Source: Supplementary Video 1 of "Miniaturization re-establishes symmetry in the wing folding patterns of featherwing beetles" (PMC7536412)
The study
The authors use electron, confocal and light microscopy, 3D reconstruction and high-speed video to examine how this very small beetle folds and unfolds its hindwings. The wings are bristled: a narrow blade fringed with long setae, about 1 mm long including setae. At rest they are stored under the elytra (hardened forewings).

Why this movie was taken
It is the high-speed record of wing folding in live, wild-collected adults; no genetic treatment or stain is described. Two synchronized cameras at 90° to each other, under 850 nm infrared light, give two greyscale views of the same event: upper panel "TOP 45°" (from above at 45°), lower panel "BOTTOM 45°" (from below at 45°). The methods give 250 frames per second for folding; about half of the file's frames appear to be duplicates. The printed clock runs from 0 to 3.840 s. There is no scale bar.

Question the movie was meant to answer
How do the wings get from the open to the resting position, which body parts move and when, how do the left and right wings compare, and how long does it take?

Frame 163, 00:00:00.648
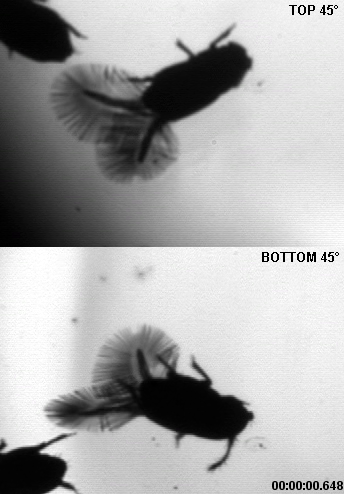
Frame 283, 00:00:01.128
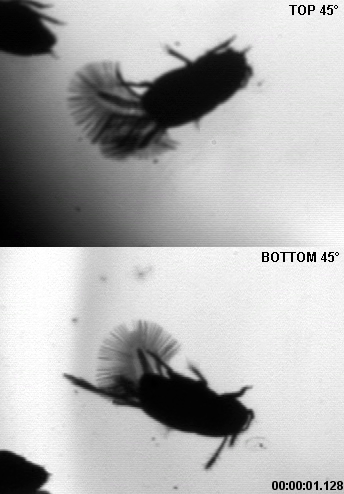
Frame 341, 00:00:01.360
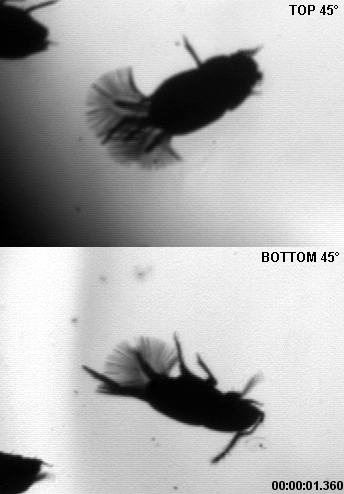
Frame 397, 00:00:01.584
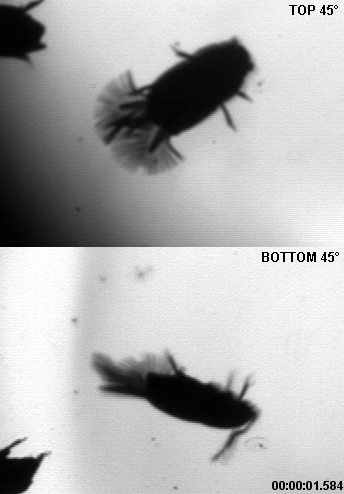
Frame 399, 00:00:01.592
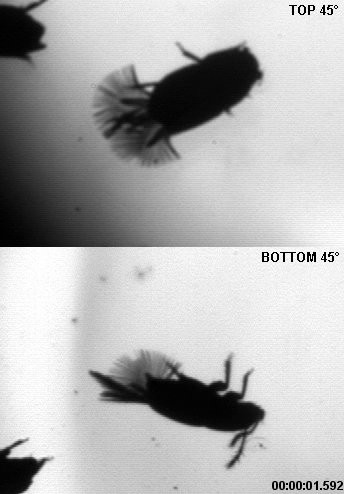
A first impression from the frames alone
The abdominal beat becomes larger and slower as the wings are stowed. The outward extremes recorded in the notes fall near 0.54, 0.85, 1.18, 1.50, 1.84, 2.19, 2.55, 2.95, 3.34 and 3.69 s. The intervals are about 0.31, 0.33, 0.32, 0.34, 0.35, 0.36, 0.40, 0.39 and 0.35 s. The swing also grows, from about an eighth of body depth early on to over a third by 2.19 s. The summary gives a single 0.35 s period and misses this drift. A rhythm that enlarges and slows while more wing enters the cleft could reflect rising load, sensory feedback from wing contact, or fatigue (inference). Body roll distorts the later amplitudes more than the timings.

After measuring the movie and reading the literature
Tiny beetle's wing-folding strokes slow only slightly
In one recorded folding of its feathery wings, a tiny beetle beats its abdomen about three times a second; the beat may lengthen by roughly a tenth, and the apparent growth in stroke size cannot be separated from the animal rolling relative to the camera.

What could not be tested comes first: there is one beetle and one folding event, no wingless animal, and the other movie lasts 0.071 s. No cause can be assigned.

A featherwing beetle tucks its bristled wings under closed elytra by beating its abdomen. The first reader said the beat grows larger and slower as the wings go in.

The beat is there. With every frame of the lower view aligned on the body, the rear ventral edge shows 10 of 10 outward extremes; the same detector on three columns nearer the head hits 5, 3 and 0. In the first three beats a neighbouring column moves too (r=0.91), so those are less cleanly tied to the tip. Over 48 settings the times match the reader's within 0.026 s.

The slowing is small. Nine intervals run 0.33, 0.32, 0.34, 0.35, 0.35, 0.34, 0.41, 0.36 and 0.36 s, a trend of 0.018 s per second, p=0.02, positive whichever is dropped. Against it: allowing for the poor timing of the first three extremes, the 95% range is -0.003 to +0.038; the six well-timed intervals give p=0.31 and inward extremes p=0.27. Simulations show that nine such intervals detect a drift of this size about three times in four, and half that drift far less often. I put lengthening in this event at about 60%.

The enlargement is not established. Projected swing rises from about 6 to about 9 pixels, 0.08 to at most 0.22 of body depth, short of the claimed third. At about 1.25 s the beetle rolls, shallower in the lower view and deeper in the upper, so the earlier strokes look foreshortened. After an approximate correction the early mean is 8.9 and the late mean 10.9 pixels, p 0.10-0.17. Raw swing follows the projection factor only weakly (r=0.28), so roll is not the whole account. The upper view gave no second trace.

Interval does follow exposed wing area (r=-0.68), but equally plain time (r=0.67), and the two are nearly one variable (r=-0.94). Load, contact feedback and fatigue are therefore untested.

The source paper already describes this stroke, with 7-10 beats in one phase and 4-5 in the next, lasting 2.62 and 1.71 s. Dividing gives midpoints of 0.31 and 0.38 s (my calculation), the same direction as here, though the ranges overlap. None of its four figures or the legends-only supplement plots the beat. Larger beetles fold by similar brushing. What remains is a nearly steady, known stroke, perhaps slightly slower late.

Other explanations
Timing rivals:
1. Constant period with jitter, about 40%. For: the non-significant subsets above and a slope range touching zero. Against: outward extremes p=0.02, all nine leave-one-out slopes positive. The subsets are also weakly powered, so they do not exclude a drift.

2. If lengthening is real, its cause is load, contact feedback or fatigue (about 15%, part of the 60%). For: interval falls as exposed wing area rises (r=-0.68; Spearman -0.86). Against: interval correlates equally with plain time (r=0.67), and wing area and time are nearly the same variable (r=-0.94), so this cannot be separated. The alternatives are a change of folding phase or the beetle's own movement: the longest interval (0.408 s) spans a lurch and roll, though dropping it leaves p=0.004.

3. Clock or duplicate-frame artefact, under 3%: all kept frames differ and the clock advances 8 ms per kept frame.

4. Leg, wing-base or whole-body motion read as abdomen: under 5% after 1.4 s; perhaps 15% for the first three beats, where a neighbouring column moves with the rear edge (r=0.91).

Amplitude rivals, judged separately: mainly body roll plus scatter, about 60%. For: roll seen in both views; the early-to-late ratio falls from 1.35 to about 1.2 after correction and is no longer significant. Against: raw amplitude tracks the projection factor only weakly (r=0.28), the correction is a crude elliptical model, and the corrected late mean is still higher (10.9 against 8.9 px). Real growth: about 40%.

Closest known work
PMC7536412 (opened, nearest): same species, same kind of recording, same abdominal stroke with beat counts and durations per phase. Left over as new: only cycle-by-cycle times in one event and a fragile 10% lengthening.

PMC11727282 (passages opened): Allomyrina dichotoma folds its wings by abdominal brushing, final phase about 1.677 s of 2.67 s; no drift of the stroke in the passages read.

PMC5852455 (passages opened): Harmonia axyridis, stroking abdomen and interlocking microtrichia; no stroke timing in the passages read.

Searches on rove-beetle, ladybird and earwig folding and on load-dependent slowing gave nothing closer. The rove-beetle and ladybird folding studies cited by the paper were not found in the open collection and not read. PMC8694699 (Drosophila grooming rhythm) was seen as abstract only and concerns another behaviour.

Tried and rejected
Upper view as an independent trace: abdomen hidden under elytra and wings and early alignment jumps, so no beat could be read; not evidence of absence. Extreme-tip columns (40-44) before 1.3 s: wing bases dominate the edge. Movie S2 as a control: too short. Regression of interval on exposed wing area: run, uninformative because wing area and time correlate at r=-0.94. Full 3D tip tracking was not possible; a two-view roll estimate from body depths was used.

